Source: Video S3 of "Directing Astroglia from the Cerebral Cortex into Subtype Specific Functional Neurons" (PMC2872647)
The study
The authors force expression of single transcription factors that act in embryonic forebrain development, such as Neurog2, in cultured astroglia from the mouse cerebral cortex, and examine what the cells become.

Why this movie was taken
The authors' usual retroviral delivery reaches only dividing cells. Here the plasmid encoding Neurog2 and DsRed was instead delivered by lipid transfection, which does not select for dividing cells, and single cells were tracked. The culture is of passaged astroglia from early postnatal (about P7) cortex, kept in differentiation medium at 37°C. The view is a high-magnification crop, one panel. Early images are bright field, with a red arrow on a cell later found to be transfected; later images show DsRed fluorescence in grey scale, which reports cells carrying the plasmid. Bright field was acquired every 4 min and fluorescence every 6-12 h, so steps between frames are uneven. The sequence spans about 5 days; a clock is printed on at least some frames. No scale bar is visible in the frames seen.

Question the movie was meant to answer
What happens to the shape and number of cells arising from one astroglial cell given Neurog2, and when?

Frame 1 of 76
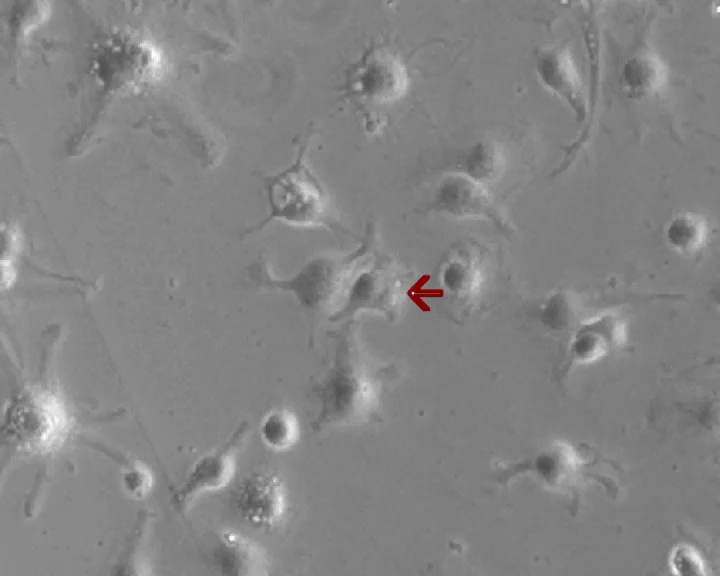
These are astroglia from early postnatal mouse cortex, grown and passaged as a sparse layer in which each cell spreads on the dish by its actin cytoskeleton and adhesions. Such cells normally stay glial, and some still divide in culture. Neurog2 is a basic helix-loop-helix transcription factor that, in the embryonic dorsal forebrain, switches on neuronal genes and promotes cell-cycle exit. The experiment asks whether it can impose that programme on a cell already committed to glia. Because lipid transfection also reaches cells that are not dividing, following one cell can show whether it converts directly or divides first.

At the start, the arrowed cell has a glial-like rather than neuronal form: a flattened body with a darker central region, probably the nucleus, and short, broad extensions, pressed against a larger spread neighbour. It has no long thin neurite and is not rounded for mitosis. Bright field cannot show whether it already makes Neurog2; its identity as a transfected cell comes from later DsRed images. The surrounding population is mixed, with flat, stellate and elongated cells beside rounded ones that may be dividing, loosely attached or dying. Several granular, vacuole-filled cells are probably stressed, perhaps by transfection, or phagocytic. Process-bearing shape alone therefore won't prove neuronal identity.

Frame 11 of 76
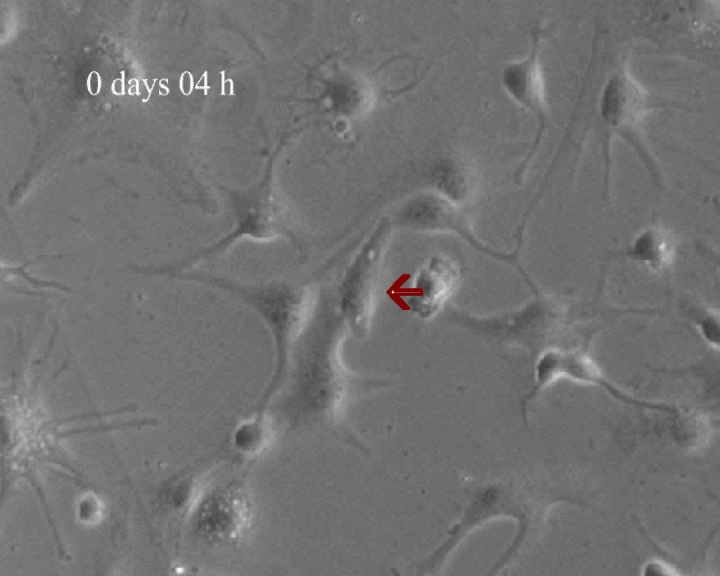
The culture is spreading and re-establishing contacts, and the arrowed cell takes part without yet doing anything specifically neuronal. Over four hours it goes from a compact, irregular body to a flat spindle lying along its neighbours. Most of this change comes between about 1 and 2 h, and the cell remains single. Cells across the field extend processes and flatten on the same schedule, including the larger cell below it, which lengthens toward it and sends out thin protrusions.

Such a shared, rapid response suggests actin-driven protrusion, new adhesions and microtubule-supported elongation, probably as cells recover from handling or adjust to the medium. It need not involve Neurog2, whose neuronal gene programme would be expected to reshape a cell over many hours to days.

The vacuolated stellate cell above loses its large vacuoles and extends long arms, so its suspected stress was at least reversible. Other cells remain granular or rounded.

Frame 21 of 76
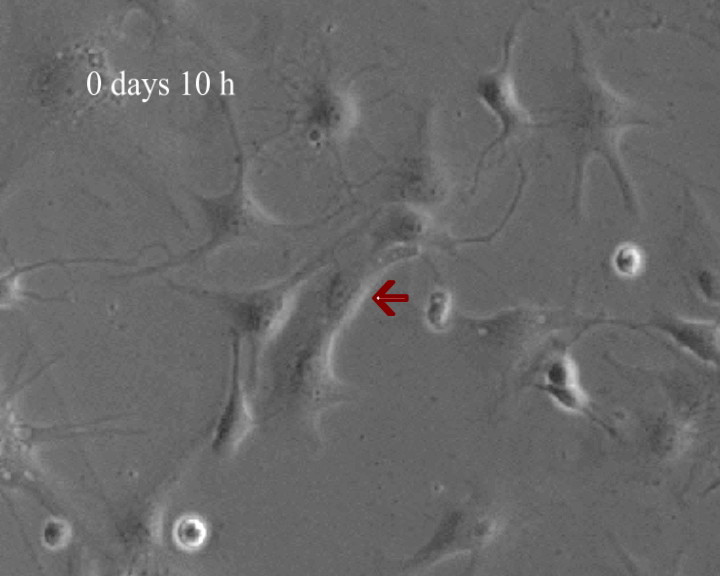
The arrowed cell is settling further into a flat, glial-like form, with no sign yet of neuronal conversion or division. It stays a slender spindle until about 7 h, its lower tip reaching along the larger neighbour. From about 8 h it flattens against that cell, so that by 10 h their borders are hard to separate, though a dark oval, probably its nucleus, remains distinct. This probably reflects stronger adhesion and contact between glial cells. Any Neurog2 made so far has not visibly overridden the glial cytoskeleton.

Shape remains changeable elsewhere without implying fate change: the rounded cell below the cluster stretches into a spindle with a thin process between about 7 and 8 h. Two other cells round up, one on the right by 8 h and the granular one below by 9 h. The right-hand cell stays round for about 2 h without visible daughters, which favours detachment or death over ordinary mitosis; the other is undecided. The granular cell beside the arrowed one shrinks and is probably dying.

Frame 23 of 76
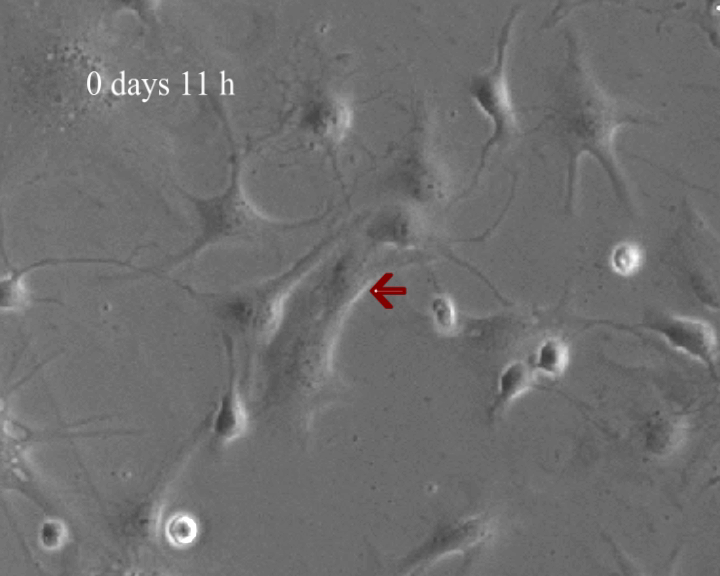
The arrowed cell is consolidating its flat, glial-like form; it remains single, with one probable nucleus and no thin neurite. It lies so closely along its larger neighbour that their border is difficult to trace, consistent with stable adhesion. Neurog2 could already be present, but no neuronal reshaping is visible.

Neighbours are more motile. Two closely apposed cells to the right separate into a rounded cell and a tapered one, which now points the opposite way. These two bodies have been distinguishable since about 2 h and have parted and pressed together more than once, so this is probably two motile cells pulling apart again rather than the end of a fresh division. The upper cell of the cluster keeps a long thin process reaching toward this pair, as it has since about 4 h, a stable contact-seeking arm among cells that shift around it. The spindle below the cluster shortens into a teardrop, probably through actomyosin contraction.

The rounded cell at the bottom, undecided earlier, has stayed round for about 2 h without daughters, making ordinary mitosis less likely.

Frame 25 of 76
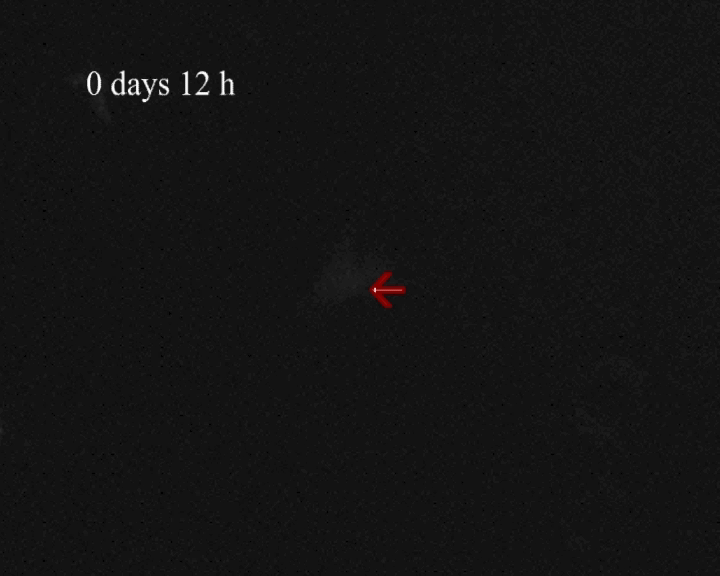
The arrowed cell is probably beginning to express the plasmid: DsRed is just detectable at 12 h as a dim, broad patch over its body and dark oval nucleus, with fainter extensions toward the upper cell of the cluster and along its free edge. Plasmid DNA must reach the nucleus and be transcribed, and DsRed must then fold and mature, which takes hours in some variants. Neurog2 from the same plasmid may therefore already be present, though DsRed doesn't measure its level.

The signal is weak, and a few other spots in the field are just as bright, though much smaller, so autofluorescence can't be excluded from brightness alone. Shape is the better evidence: the patch covers the arrowed cell and stops short of the main body of its closely apposed neighbour, so the label, if it is DsRed, belongs to one cell.

Bright field up to 12 h shows essentially no change: the cell is still flat, single and without a neurite. If this is expression, it starts in a glial-shaped cell, before any visible neuronal reshaping or division. The rounded cells nearby still show no daughters.

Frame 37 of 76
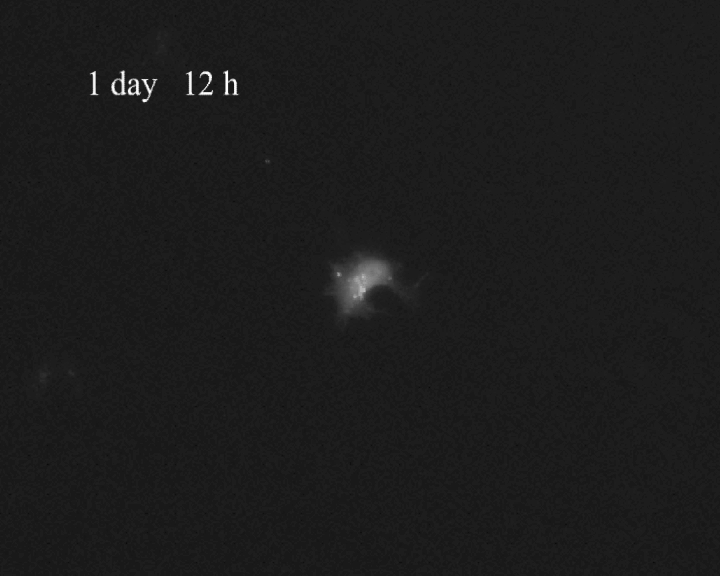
The arrowed cell is now clearly expressing the plasmid. The doubtful patch at 12 h persists and its total signal roughly triples by 24 h, then more than doubles again by 30 h, which supports the earlier reading of it as DsRed. Neurog2 has probably been accumulating too.

The cell also remodels. It is broad at 18 h, fan-shaped at 24 h, and by 30 h a long, broad spindle with a spread, ruffled end, still glial in form. By 36 h it has pulled into a compact body with short spikes, probably retraction fibres or filopodia, and one thin side process. Between 30 and 36 h total DsRed rises only about 1.3-fold while the cell's footprint shrinks by about a fifth, so much of the brighter body at 36 h comes from thickening rather than new synthesis. Bright puncta, first visible at 24 h, are probably DsRed in lysosomes or aggregates.

This contraction could begin neuronal reshaping, but premitotic retraction, stress or ordinary motility fit too. The body curves around a dark round area, perhaps an unlabelled neighbour. Only one connected labelled cell is visible, so there is no evidence of division, though six-hour gaps hide intermediate steps.

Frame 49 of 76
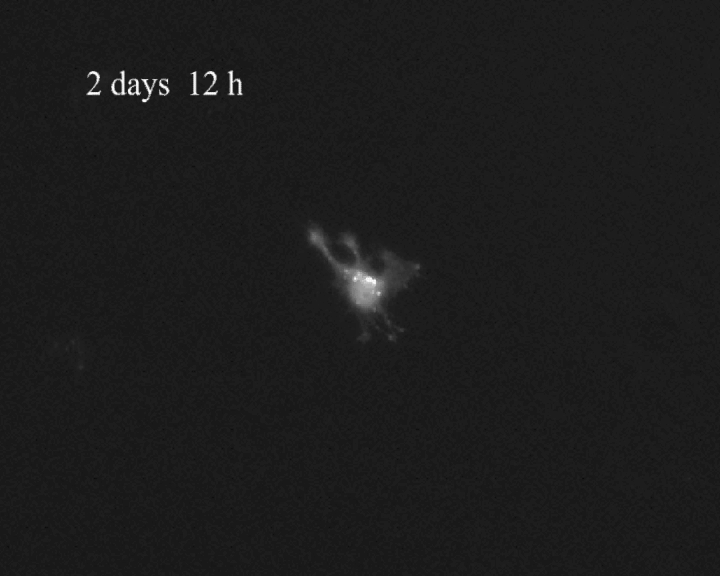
The DsRed cell is giving up its spread form for a compact body with slender processes, possibly the first neuron-like reshaping. From 36 h it goes from a spiky sheet, which has put out a thin process by 42 h, to a wedge with one tapering process by 48 h. By 54 h it has a small body and a longer process pointing a new way, with a ruffled sheet opposite. By 60 h the body is rounder, with short branches ending in swollen tips, thin beaded processes on the opposite side and one remaining broad lamella. Total DsRed stays nearly level from 42 to 60 h, so the brighter body mainly reflects cytoplasm drawing in and thickening.

Microtubules probably support the processes while actin drives the tips, which could be growth cones or, since the long process has shortened, retraction bulbs. This trial-and-error extension resembles immature neurons, but motile glia can look similar, so fate is unsettled.

One labelled body is visible at each time point, so the contraction at 36 h probably wasn't premitotic. The bright puncta sit at the base of the process at 42 and 48 h, but at 54 h they line the flank of the body between the long process and the ruffled sheet. They therefore follow the body rather than one process, consistent with perinuclear lysosomes.

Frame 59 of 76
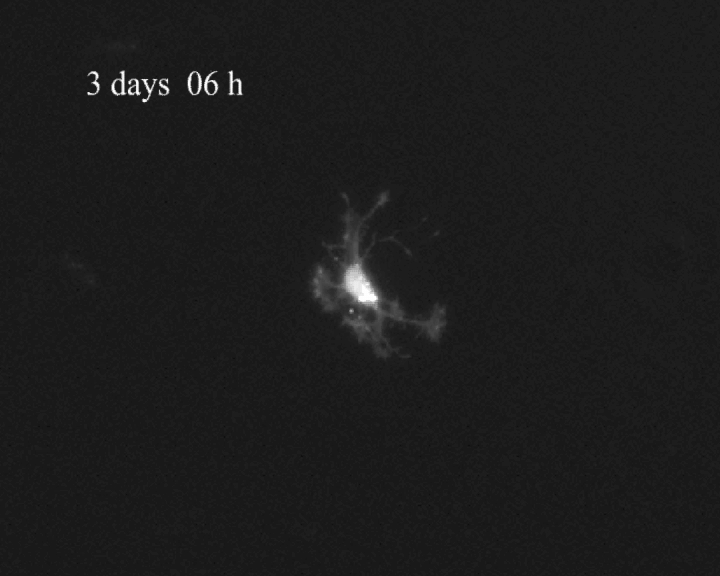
The DsRed cell is still single and its processes are now highly dynamic, but it has not fixed a neuronal axis. By 66 h it becomes bipolar: a long process ends in a spread, growth-cone-like tip, with a thinner process opposite, much like a migrating immature neuron. By 72 h this axis is lost, with several shorter arms and one long, hair-thin process, and by 78 h branched arms with frilly ends surround a smaller, brighter body. Probably, actin-rich tips explore while microtubules stabilise few branches for long.

In embryonic cortex, Neurog2 promotes the multipolar-to-bipolar transition of new neurons; here bipolarity is reversible. The frilly, branched form also suits a motile glial or progenitor-like cell, so fate remains open. The brighter body probably combines DsRed accumulation with thickening.

The puncta lay away from the longest process at 66 h, so their earlier position at a process base doesn't mark polarity, though a perinuclear lysosomal cluster still fits.

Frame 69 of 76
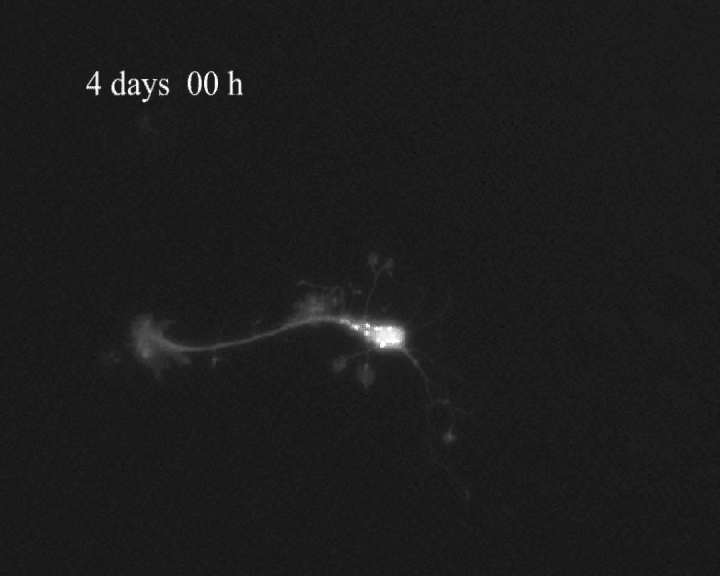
The DsRed cell now looks strongly like an immature neuron: it drops most of its frilly sheets, grows long neurites and, by 96 h, favours one. At 84 h a hair-thin process ending in a growth-cone-like tip reaches far from one pole, with a short branched tuft opposite. By 90 h that process is essentially gone, and a curved one with a large fan-shaped tip has grown on another side, alongside two slimmer neurites. By 96 h the dominant process, probably the same curved one now straighter and longer, is thicker, while most others are short with swollen tips or very thin.

This is probably neurite competition: microtubules and cargo stabilise one branch while others retract. It may become an axon, but it could also be a migratory leading process: between 90 and 96 h the body shifts roughly one body length toward it, judged against two faint spots elsewhere in the field, which may themselves be cells. Earlier axes didn't last. The puncta now line its base, consistent with vesicles entering a microtubule-rich neurite, although they occupied other process bases before.

There is still one labelled body and no visible division, favouring direct conversion.

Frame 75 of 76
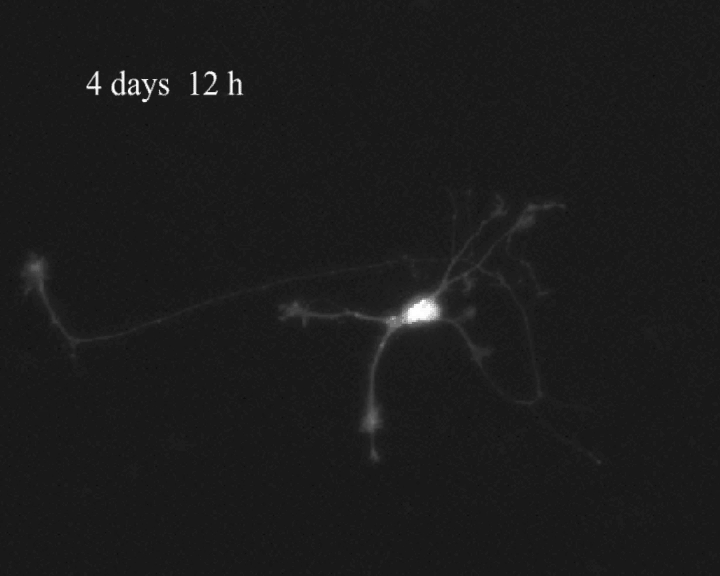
The DsRed cell is elaborating a neuron-like arbor, though the dominance of one neurite at 96 h did not last. By 102 h the body is spindle-shaped and a short trunk on the same side carries two long neurites, one with side branches, while an opposite neurite bends to a growth-cone-like tip, with a much fainter hair-thin process beside it. By 108 h it is multipolar: two thicker, shorter neurites end in growth cones on one side, with a tuft of branched, thin neurites on the other.

A very long, hair-thin process also runs past the body to a distant growth cone. Its origin seems to lie among the thin branches, and it could be an early axon, with the thicker neurites as future dendrites, but only axonal and dendritic markers would show this.

Whether the body has followed the 96 h process cannot be told, because the view is re-centred on the cell between time points, so that process could still have been a leading process. Puncta crowd the shared trunk at 102 h, then mostly lie in or beside the body, suggesting mobile vesicles. There is still one labelled body, so direct conversion without division remains favoured.

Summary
Neurog2 normally drives neuronal genes and cell-cycle exit in embryonic cortex; here one postnatal astroglial cell carrying the plasmid gradually takes on a neuron-like form. Over the first 10 h the cell spreads and flattens against its neighbours, probably through general actin and adhesion changes, as untracked cells spread too. DsRed is barely detectable at 12 h, while the cell is still flat, and its total rises roughly sevenfold by 30 h, when it is unmistakable. At 36 h the cell contracts into a spiky, compact body. From 48 to 60 h it replaces most of its broad sheet with tapering processes. It is bipolar at 66 h, then multipolar with frilly, branched arms by 78 h. From 84 to 96 h it drops most of the frills and grows long neurites with growth-cone-like tips, one briefly dominant. By 108 h a small, bright body bears several neurites, and a hair-thin process, probably its own, runs far beyond it. Probably, actin-rich tips explore while microtubules stabilise selected branches.

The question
One astroglial cell gives rise to one neuron-like cell, with no division seen. It is flat and glial-like at 10 h (frame 21), compact at 36 h (frame 37), branched but undecided at 78 h (frame 59) and strongly neuron-like by 84-108 h (up to frame 75). The movie answers clearly for shape, and fairly well for number: every clear fluorescence image shows one labelled body, though gaps of about 6 h could hide a division whose daughter died, left the crop or lost label. In the companion movie of a retrovirus-infected, fate-mapped cell, one labelled body becomes two between 48 and 60 h and both go on to look neuron-like, so division can accompany conversion but does not appear to be required here. The movie answers fate and cause only partly, because there is no neuronal marker, electrical recording or DsRed-only control, and starting identity rests on culture and shape. In other work, similar cultures carrying an uninduced form of Neurog2 made virtually no neurons in a week (PMC4509553), which favours Neurog2 as the cause.

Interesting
1. The cell repeatedly loses its polarity: the axes at 66, 84 and 96 h do not last. Neurite growth may begin before axon specification is fixed, or the culture may lack stabilising cues. The instability is clear, its cause a guess. Frequent imaging with a microtubule or axon-initial-segment reporter would test it.

2. Thin processes bend sharply at 108 h, including the longest one near its distant growth cone. They may follow or anchor on unlabelled glia. I am moderately sure of the bends, and unsure of the guidance and of the longest process's exact origin. Labelling the glia, or plating on patterned adhesive substrates, would test this.

3. Visible remodelling follows detectable DsRed by roughly a day, and neuron-like neurites by about two to three. In similar astroglia, activated Neurog2 changes transcripts within 4 h (PMC4509553), so a slow first response is unlikely; the lag more probably reflects Neurog2 build-up, later steps of the gene cascade or dismantling of the glial cytoskeleton. The delay is fairly certain, but its start is blurred by reporter maturation. Inducible Neurog2 with a live neuronal-gene reporter, beside a DsRed-only control, would separate these.

